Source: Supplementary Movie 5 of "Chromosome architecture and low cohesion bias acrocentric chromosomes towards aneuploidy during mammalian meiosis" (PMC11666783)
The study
The authors label classes of chromosomes in living pig oocytes from young animals and follow them through meiosis, comparing acrocentric chromosomes (centromere near one end) with metacentric ones (centromere near the middle).

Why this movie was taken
It is one of three example movies of anaphase I, chosen to show different segregation behaviours. The oocyte was injected with mRNAs at the germinal vesicle stage. Green is the Acrocentric-TALE, a fluorescent protein that binds DNA repeats near the centromeres of all six acrocentric chromosome types; metacentric chromosomes are not labelled by it. Magenta is kinetochores (mScarlet-hCENPC) and blue is all chromosomes (H2B-SNAPf). Single merged panel; each frame is a projection of 24 sections 1 µm apart, taken every 4 min. The clock is hours:minutes, with 00:00 at anaphase onset, running from -01:44 to 05:36. An arrowhead added by the authors marks a chromosome of interest. No scale bar is given. Whether this movie was taken by confocal or light-sheet microscopy is not stated.

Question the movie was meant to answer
How do the labelled and unlabelled chromosomes move before, during and after anaphase I, and where does each end up?

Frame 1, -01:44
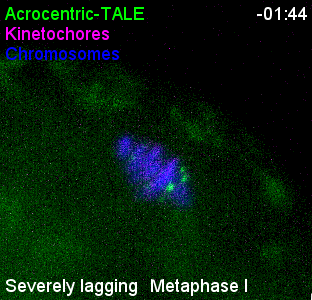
This pig oocyte is in metaphase I, holding its paired chromosomes on the spindle before the first division. Each pair is a bivalent: two homologues, each of two sister chromatids, linked by crossovers and by cohesin along the arms. Sister kinetochores normally act together and attach to one pole, so the homologues are pulled toward opposite poles. At anaphase, separase cuts arm cohesin and the homologues part, while protected centromeric cohesin keeps sisters joined. One set goes into a small polar body and the other stays in the egg. Pigs have 19 pairs, six of them acrocentric, and the experiment asks whether these move differently from the metacentrics.

Here the H2B-marked chromosomes form a compact band just beneath the oocyte surface and roughly parallel to it, so the unlabelled spindle probably points one pole at the cortex, where a polar body could form. Acrocentric-TALE foci lie near one end of the plate, some on its cortical side and one on its inner side. They could be the homologous centromeres of one bivalent under tension, but the projection cannot prove that pairing. Fewer foci stand out than six bivalents should give, and hCENPC kinetochores are hard to resolve, so not every acrocentric can be followed. The authors' title promises severe lagging, but no chromosome has separated yet.

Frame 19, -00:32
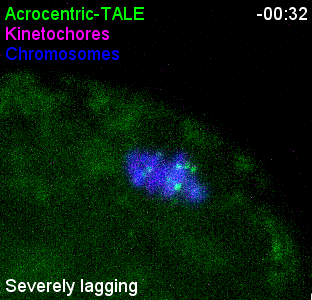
The oocyte stays in metaphase I for these 72 minutes: the homologues remain joined while the spindle keeps shifting the bivalents within the plate. H2B-marked chromosomes bulge from both ends and the inner face of the plate until about -00:36, giving it a ragged outline. By -00:32 they lie in a tighter, flatter band, still just under the cortex. Opposing microtubule pulls and forces on chromosome arms probably draw the outliers in, though rotation of the spindle relative to the projection could also make the plate look narrower.

More Acrocentric-TALE foci are now distinguishable. A body bulging from the inner face near the opposite end carries a small focus on its plate-facing side until it rejoins the band, so it is probably an acrocentric that was slow to align, and the acrocentrics are not confined to one end as the first note implied. Foci persist on the cortical side and one bright focus on the inner side without steadily moving apart, which fits bi-oriented homologues still held by arm cohesin. In other oocytes, APC/C destroys securin and cyclin B during the run-up to anaphase. That may be under way here, but neither is labelled.

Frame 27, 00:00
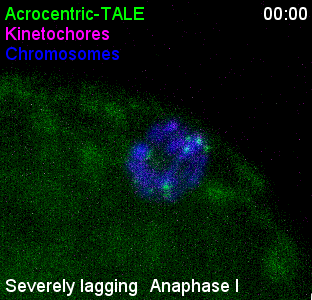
The oocyte enters anaphase I: the homologues begin to part, abruptly after a long hold. Until -00:12 the plate stays compact, with only small shifts of chromosomes at its ends. By -00:04 the H2B-marked mass has thickened along the axis toward the cortex, and at 00:00 it opens into a ring around a nearly chromosome-free centre. Separase has probably cleaved arm cohesin, letting kinetochore microtubules pull the homologues apart while the spindle midzone occupies the gap. One set now lies almost against the oocyte surface, supporting the pole-to-cortex orientation proposed earlier.

Acrocentric-TALE foci go both ways: a cluster travels with the cortical set, while a bright focus and fainter ones stay with the inner set. Chromatin still joins the two sets at both sides of the ring, and a TALE focus lies on its inner rim. These could be trailing arms, late-separating homologues or overlap in the projection, so no individual chromosome can yet be called lagging.

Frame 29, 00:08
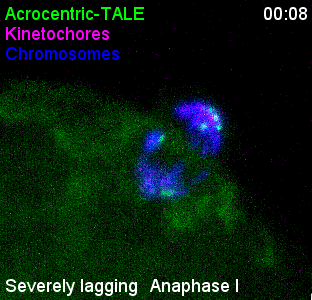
The oocyte now pulls its homologues fully apart and begins to push one set out as the future polar body. The cortical set moves outward in a bulge beyond the former surface, while the inner set stays roughly in place, so cortical protrusion or spindle elongation probably adds to the poleward pull. Chromosome arms trail from both sets toward the midzone, and several Acrocentric-TALE foci lie on the poleward edges, as expected when centromeres lead.

One acrocentric is left behind: the TALE focus on the ring's inner rim at 00:00 proves to mark a chromosome at the spindle's side, which by 00:08 stands almost clear of the inner set. Its labelled centromere end faces the cortical set, suggesting attachment toward that pole, but it has not kept up. Opposing pulls on its sister kinetochores could hold it back; the microtubules are unlabelled. Across the midzone, a thin unlabelled chromatin strand may be another laggard or a trailing arm.

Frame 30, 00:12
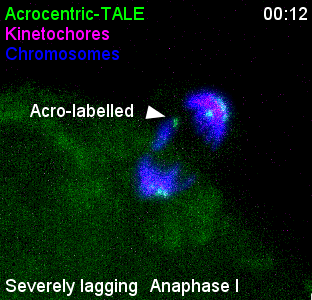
The lagging acrocentric, now marked by the authors, is being pulled toward the cortical set, centromere first. In four minutes its TALE focus advances farther than the cortical set does, narrowing the gap, and its body changes from a stubby oval to a slender rod along the spindle axis, with its arm trailing toward the inner set. This suggests that the net force acts at the centromere toward the polar body pole. If sister kinetochores are pulled in opposite directions, those pulls are no longer balanced. The rod shape could reflect drag, a residual arm tether to the inner set or rotation into view; a narrow gap now separates its tail from that set.

The other chromosomes tighten into two groups as trailing arms draw in. TALE foci sit at the poleward edge of the inner set. The thin unlabelled strand retracts to that set's flank, favouring a trailing arm or mildly late chromosome over a severe laggard.

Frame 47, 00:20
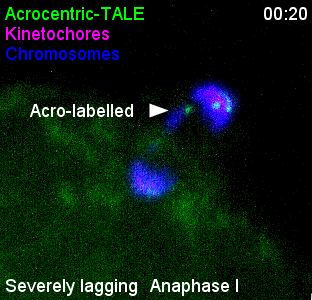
The lagging acrocentric is still drawn toward the polar body set, centromere first, while the chromatin trailing behind it stretches and seems to come apart. Its TALE focus advances more than the cortical set does and now almost touches that set's near edge, so a net poleward pull at its centromere probably persists. Midzone sliding or continued cortical protrusion could add to the two main sets' separation.

At 00:16 a narrow H2B-marked tail runs without a break from the laggard's body, and a gap separates that tail from the inner set. The far end hardly moves while the centromere advances, so the span from TALE focus to tail end grows by about a third by 00:16 and about 70% by 00:20. By then the tail has become a separate faint piece between the laggard and the inner set. An arm or chromatid held or pulled from the egg side would behave this way; another chromosome's arm lying in line with the laggard is the main alternative. The faint TALE signal beside the piece barely exceeds the cytoplasmic background, so it does not show whether a centromere is there.

The inner set has drawn in its arms, including the thin strand on its flank, which supports that strand being only mildly late.

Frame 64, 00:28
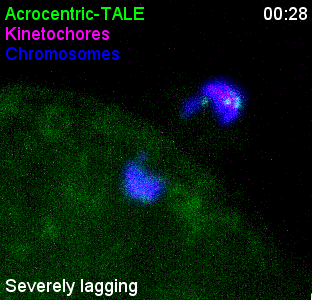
The lagging acrocentric has reached the polar body set and now appears to segregate with it, late but on the side its centromere was facing. Its TALE focus touches that set's inner edge, having again moved farther than the set itself, while its arm still trails toward the midzone. The net pull at its centromere therefore still favours the outer pole, and contact in projection does not prove full incorporation.

The thin chromatin behind it goes the other way: by 00:24 it joins the inner set as a small projection, leaving a wide clear gap behind the laggard. Because this piece had extended unbroken from the laggard, the chromosome may have been stretched between the two poles until part of it separated, although an inner-set arm that merely lay in line with it remains possible. At 00:24 a small TALE spot also stands out at the laggard's trailing tip, at the opposite end from its leading centromere, and it fades by 00:28. This could be a sister centromere, its homologue's centromere or a minor binding site.

The two sets keep separating, probably through midzone sliding. The main cytoplasmic edge now runs between them, which fits polar body formation, but without a membrane marker, closure cannot be judged.

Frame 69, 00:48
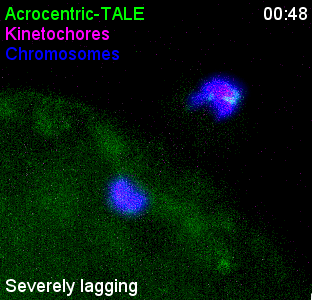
The oocyte moves into late anaphase or telophase, and the lagging acrocentric is drawn into the polar body set. Its TALE focus, at that set's inner edge at 00:28, lies within the chromatin mass by about 00:44, while its body shortens to a stub. Continued poleward pull and chromosome compaction could both contribute; rotation could exaggerate the shortening. A weak TALE spot persists at its trailing tip, perhaps a sister centromere held back, another chromosome's centromere or a minor binding site, so whether both its sisters travel together is unproven.

The egg set absorbs its small projection by about 00:36 and rounds into a smooth oval. Whatever that chromatin was, it stays with the egg; absorption does not tell an arm of the egg set from a part of the laggard that was left behind. The egg set's TALE foci also sink to the level of the cytoplasm, probably because the set lies deeper or has turned, so its acrocentrics cannot be counted now.

The sets separate further, mainly because the egg set moves inward while the polar body set barely shifts. Midzone elongation or cytoplasmic flow could drive this. The TALE patches beneath the egg surface lack H2B and are probably cytoplasmic pools, not lost chromosomes.

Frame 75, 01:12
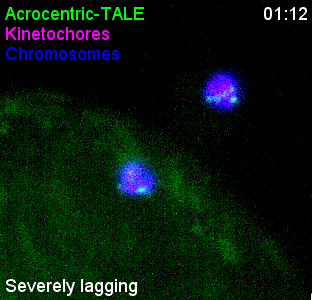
The oocyte is completing telophase I: both chromosome sets condense into compact masses, and the lagging acrocentric's stub can no longer be told apart from the polar body set. The stub shortens until about 00:56 and disappears by about 01:04, leaving a nearly round mass. It may have been absorbed, or turned behind the mass or beyond the imaged depth. No H2B-marked piece is visible in the midzone, and the weak TALE signal at the stub's tip goes the same way, but individual chromatids cannot be counted. TALE foci now lie mostly on the mass's egg-facing side, so the poleward arrangement is lost there, probably through rearrangement or rotation.

The egg set drifts along the cortex until about 00:56, then returns toward the surface, reversing its earlier inward movement. Spindle disassembly, actin-driven flow or rotation of the egg could cause this. A TALE focus reappears at its inner edge from about 00:52, probably by clustering or turning into view. In other mammalian oocytes, chromosomes pass straight into meiosis II without an interphase (PMC4418673); this clustering may precede second-spindle assembly.

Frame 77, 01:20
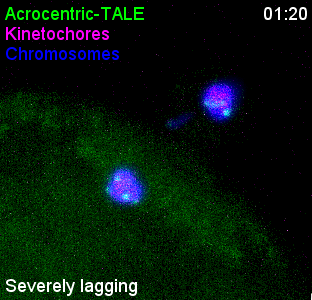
An H2B-marked chromosome or chromatid now lies apart from the polar body set, on its egg-facing side, so at least one piece of chromatin is not in either main mass. It is barely detectable at 01:16 and a dim rod by 01:20. Because it appears in place, with no visible stalk back to the set, it more likely drifted or rotated into the imaged depth than broke away. A weak Acrocentric-TALE signal at its end farthest from the polar body set suggests an acrocentric, though it barely exceeds background.

This makes it doubtful that the laggard was fully absorbed by 01:12. The rod lies on the side of the set where the laggard's stub was last seen, and its weak outer TALE signal recalls the one at that stub's trailing tip. It is therefore probably the laggard or part of it, such as a separated sister, though another chromosome is possible. Its position does not settle which cell holds it.

The egg set slides slightly inward and along the cortex, and its TALE foci resolve into several separate spots, probably as chromosomes rearrange or the mass turns.

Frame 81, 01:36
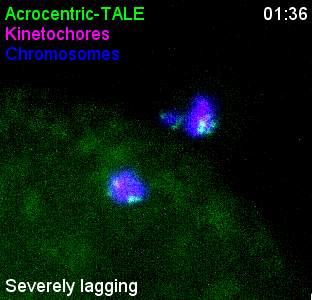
The stray chromatin very probably includes an acrocentric chromosome or chromatid and may still be connected to the polar body set. Its Acrocentric-TALE focus, on the end away from that set, is now unmistakable, and its H2B signal has brightened, as expected if it turned further into the imaged depth. A thin H2B-marked thread appears between it and the set at about 01:28, carries TALE signal by 01:32, and has become a short bridge by 01:36. The 01:20 note's missing stalk therefore does not show that the piece was free.

TALE signal at both ends could mean separated sister centromeres, stretched centromeric repeats or two overlapping acrocentrics; no resolved kinetochores distinguish these. The gap closes mainly because the main set moves toward the piece, elongating as its TALE foci gather on one side. Rotation or settling of the polar body could explain this without renewed spindle pulling.

The egg set barely moves and stays compact, with no visible second metaphase plate yet.

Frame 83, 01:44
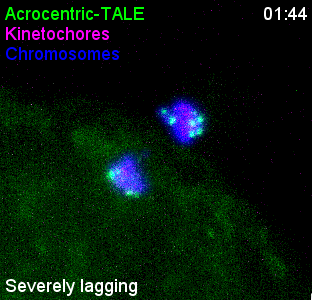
The polar body set has closed up with the stray acrocentric chromatin, which now forms a shoulder on its flank. The outer tip hardly moves while the main set shifts toward it, so the polar body contents probably rotate or settle rather than a spindle reeling the piece in. Being in one mass makes it likely that this chromatin is in the polar body, though no membrane is labelled.

The shoulder keeps two distinct TALE foci, one at its tip and a brighter one where it joins the set, so stretched repeats now seem less likely than two separate centromeres. The laggard showed the same order at 00:24, a bright leading focus against the set and a weaker one at its trailing tip, which supports the shoulder being the laggard turned back into view. About five more foci resolve on the far side. A total near seven could mean one acrocentric too many in the polar body, or six with one pair of sisters split; two homologues, two sisters and overlap cannot be told apart.

The egg set moves toward the surface and changes from rounded to wedge-shaped, with TALE foci on its inward sides. A faint H2B wisp appears on its cortical side at 01:44. Chromosomes may be loosening as a second spindle assembles, but rotation could look similar.

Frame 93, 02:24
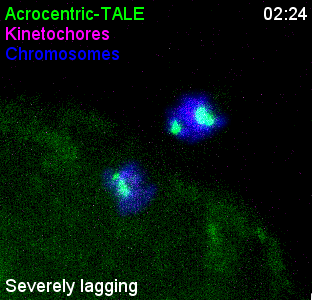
The egg's chromosomes loosen and rearrange, probably as prometaphase II begins, while the polar body's stay compact, probably because only the egg is rebuilding a spindle. In the egg, TALE foci that sat in two groups on the inward edges converge from about 02:04, merge into one patch by 02:12–02:16, and by 02:24 form a short row crossing the mass with H2B-marked chromatin on both sides. H2B signal dims as the chromatin spreads into blunt lobes. New microtubules gathering centromeres while arms splay outward would explain this, though rotation could contribute and no flat plate has formed.

In the polar body, acrocentric centromeres also cluster. The far-side foci fuse into one large patch by about 02:04, and the shoulder's two foci merge into one by 02:12. TALE signal grows in both sets, more than doubling in the polar body, so more TALE probably binds the repeats as chromatin opens; TALE bridging might help clustering. Meanwhile hCENPC signal over both masses weakens. The shoulder's cluster stays separate as the shoulder is absorbed. Its merger does not show whether it held split sisters or two acrocentrics, and individual centromeres can no longer be counted. The egg's cortical wisp at 01:44 did not persist, so it was weak evidence of loosening.

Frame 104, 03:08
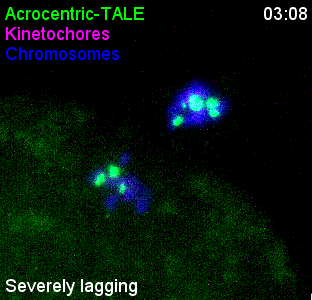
The egg chromosomes come apart from one another, strengthening the case for prometaphase II, when new microtubules capture chromosomes and move them independently. The TALE row seen at 02:24 breaks into four or five foci by 02:32–02:48, so it was not an early plate. H2B-marked lobes spread outward, and by 02:56 one small chromosome body sits apart, toward the polar body, with a fainter one on the opposite side. The outer one shows no clear TALE signal and may be a metacentric not yet congressed. The inner one gains a small TALE focus by 03:04, which by 03:08 lies at its tip pointing away from the other chromosomes. It is therefore probably an acrocentric whose centromere is pulled toward the inner side. By 03:08 both bodies lie closer to the group again, as if drawn back toward the centre. The main band runs roughly along the cortex, hinting at a spindle axis across it, but no microtubules are labelled. The brighter TALE foci regroup into about three, mostly at one end of the band.

In the polar body, the large TALE patch divides into two by about 02:52, and one part looks double by 03:08. The earlier fusion was therefore at least partly clustering or overlap. A small focus also appears beside the shoulder's cluster, but cannot be identified as a split sister.

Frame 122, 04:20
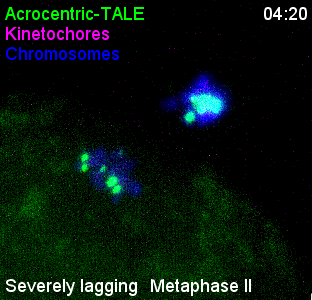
The egg gathers its chromosomes onto the second spindle, and by 04:20 the authors call it metaphase II. The outlying H2B-marked bodies rejoin the main group by about 03:56, probably pulled in as microtubules capture both sister kinetochores. The inner one keeps its TALE focus at its outward tip until about 03:44, so this acrocentric congresses with its centromere still drawn toward the inner side. A TALE spot beside the outer body from 03:20 makes the guess that it was a metacentric less secure. The band still looks broad and patchy, so the spindle may be tilted or some chromosomes still adjusting.

The TALE focus at the band's end resolves into a close pair at 03:20 and stays paired or elongated. This could be one acrocentric's sister centromeres under opposing pulls, or two chromosomes. The other pair formed when separate foci converged, so it more likely marks different chromosomes. With a dim focus in the middle and a faint one on the cortical side, six foci are visible between 04:12 and 04:28. That equals a full set only if each marks one chromosome; a sister pair among them would leave five.

In the polar body, the large TALE patches merge again by 03:20, while the shoulder's cluster stays distinct. A dim, TALE-negative H2B body emerges from the mass after 03:56, probably a metacentric chromosome or chromatid drifting or turning into view.

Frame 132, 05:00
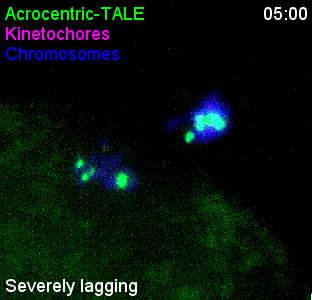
The egg holds its chromosomes in metaphase II, with no sign of a second anaphase: H2B-marked chromatin stays in one broad band although the authors' stage label ends before 05:00. Pig eggs normally arrest here until fertilised. Chromosomes still move within the band. The end TALE pair merges around 04:32, re-separates by 04:36 and stays oriented largely across the band, then draws farther apart from about 04:56. Sister centromeres stretched and relaxed by opposing microtubules could do this, but the widening gap makes two different chromosomes at least as likely. At the other end, the brighter pair merges into one focus by about 04:56. The faint TALE focus on the band's cortical side persists, and at 05:00 a small H2B body beside it lies off the band, so alignment of this probable acrocentric may be incomplete.

In the polar body, the dim TALE-negative body becomes a rod reaching the main mass by 04:52, so it may have been an attached arm rather than a drifting chromosome. The shoulder's TALE cluster increasingly protrudes, while the main patch briefly sheds a focus and reabsorbs it, consistent with loose clustering rather than spindle-driven segregation.

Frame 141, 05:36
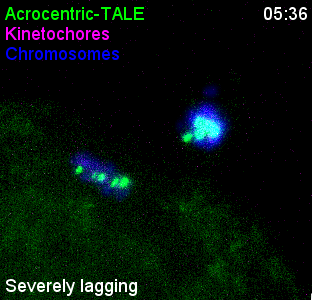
The egg tightens its metaphase II plate, and no second anaphase appears by the end of the movie. The small outlying body merges with the band by about 05:12, probably through late congression, and the broad band becomes a narrow plate by 05:36. Acrocentric-TALE foci now lie in a row roughly along the plate, as expected for centromeres under balanced pulls from both poles, though the spindle turning edge-on could add to the narrowing.

The presumed sister pair at one end keeps separating: by 05:12 its foci are nearly twice as far apart as at 04:20, and one then lies near the middle of the plate while the other stays near the end. They were therefore more likely two chromosomes than sisters held by centromeric cohesin. The bright focus at the other end resolves into two along the plate by 05:28. About five foci are visible at the end, and the faint cortical focus was last separable at about 05:20, so six acrocentrics are possible but not proven.

In the polar body, the shoulder's TALE cluster persists while TALE-negative chromatin fades on one side and a dim body appears opposite, suggesting drift or rotation. The laggard's final place is probably there, but both sisters' fate remains unproven.

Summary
A pig oocyte must separate paired homologues, discard one set in a polar body, and hold the other on a second spindle. Cohesin holds each pair together against spindle pull until separase, not labelled here, cuts it along the arms. From -01:44 to -00:12 the H2B-marked bivalents stayed in a plate beneath the cortex and tightened. At 00:00 the homologues parted, and by 00:08 one set was moving out in a cortical bulge. An acrocentric stayed behind between the sets, its Acrocentric-TALE focus facing the outer one. It moved centromere first while its trailing chromatin stretched (00:16) and a piece apparently separated toward the egg set (00:20–00:24). It reached the outer set by about 00:28 and could not be told from it by about 01:04, though TALE-marked chromatin reappeared beside that set from 01:16. The sets then diverged, probably because only the egg built a working spindle. Egg chromosomes loosened by 02:24, scattered around 03:00 and formed a narrow plate by 05:36, without a second anaphase. Polar body chromosomes formed no plate, and their TALE foci clustered.

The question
The movie answers partly. Before anaphase, labelled and unlabelled chromosomes shared one plate (-01:44 to -00:12). During anaphase most acrocentrics travelled with the metacentrics, with TALE foci at poleward edges (00:08–00:12). One acrocentric lagged severely (00:08–00:28), then joined the probable polar body set. An unlabelled strand was at most mildly late and joined the egg set (00:12–00:20). The authors state that the laggard missegregated. The foci do not prove this: about seven were visible in the polar body (01:44), and six (04:12–04:28) then about five (05:36) in the egg, with overlap and possible split sisters. Individual metacentrics could not be followed, kinetochores were poorly resolved, and the fate of both laggard sisters is unproven. One oocyte cannot show that acrocentrics lag more often.

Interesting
First, the laggard outran the set it was joining while its trailing chromatin stretched and a piece went the other way (00:12–00:28). It may have been pulled toward both poles, through opposing attachments at its sister kinetochores or a tethered arm, until one side gave way. The stretch and catch-up are clear, the cause and the origin of the piece are guesses. Imaging labelled microtubules and resolved kinetochores at shorter intervals, or cutting fibres on one side by laser, would test it.

Second, TALE-marked chromatin appeared beside the polar body set at 01:16–01:36, and a separate focus persisted to 05:36. With a weak outer focus and a brighter one against the set, it resembles the laggard at 00:24, so it is probably the laggard turned back into view. Separateness alone is no proof: in the authors' mildly lagging example a polar body also ends with a TALE focus set apart. Photoactivating the laggard's chromatin, with a membrane marker, would trace it.

Third, TALE foci enlarged and brightened in both sets after 01:44, but those in the polar body merged lastingly, while the egg's merged only briefly (02:12–02:16) before separating. Polar body foci also merge in the authors' example without lagging, so lagging need not cause this. Centromeric repeats may coalesce without spindle tension, or the TALE protein may bridge them. Clustering is clear, though overlap contributes. Depolymerising egg microtubules and using DNA FISH in oocytes without TALE would separate these.

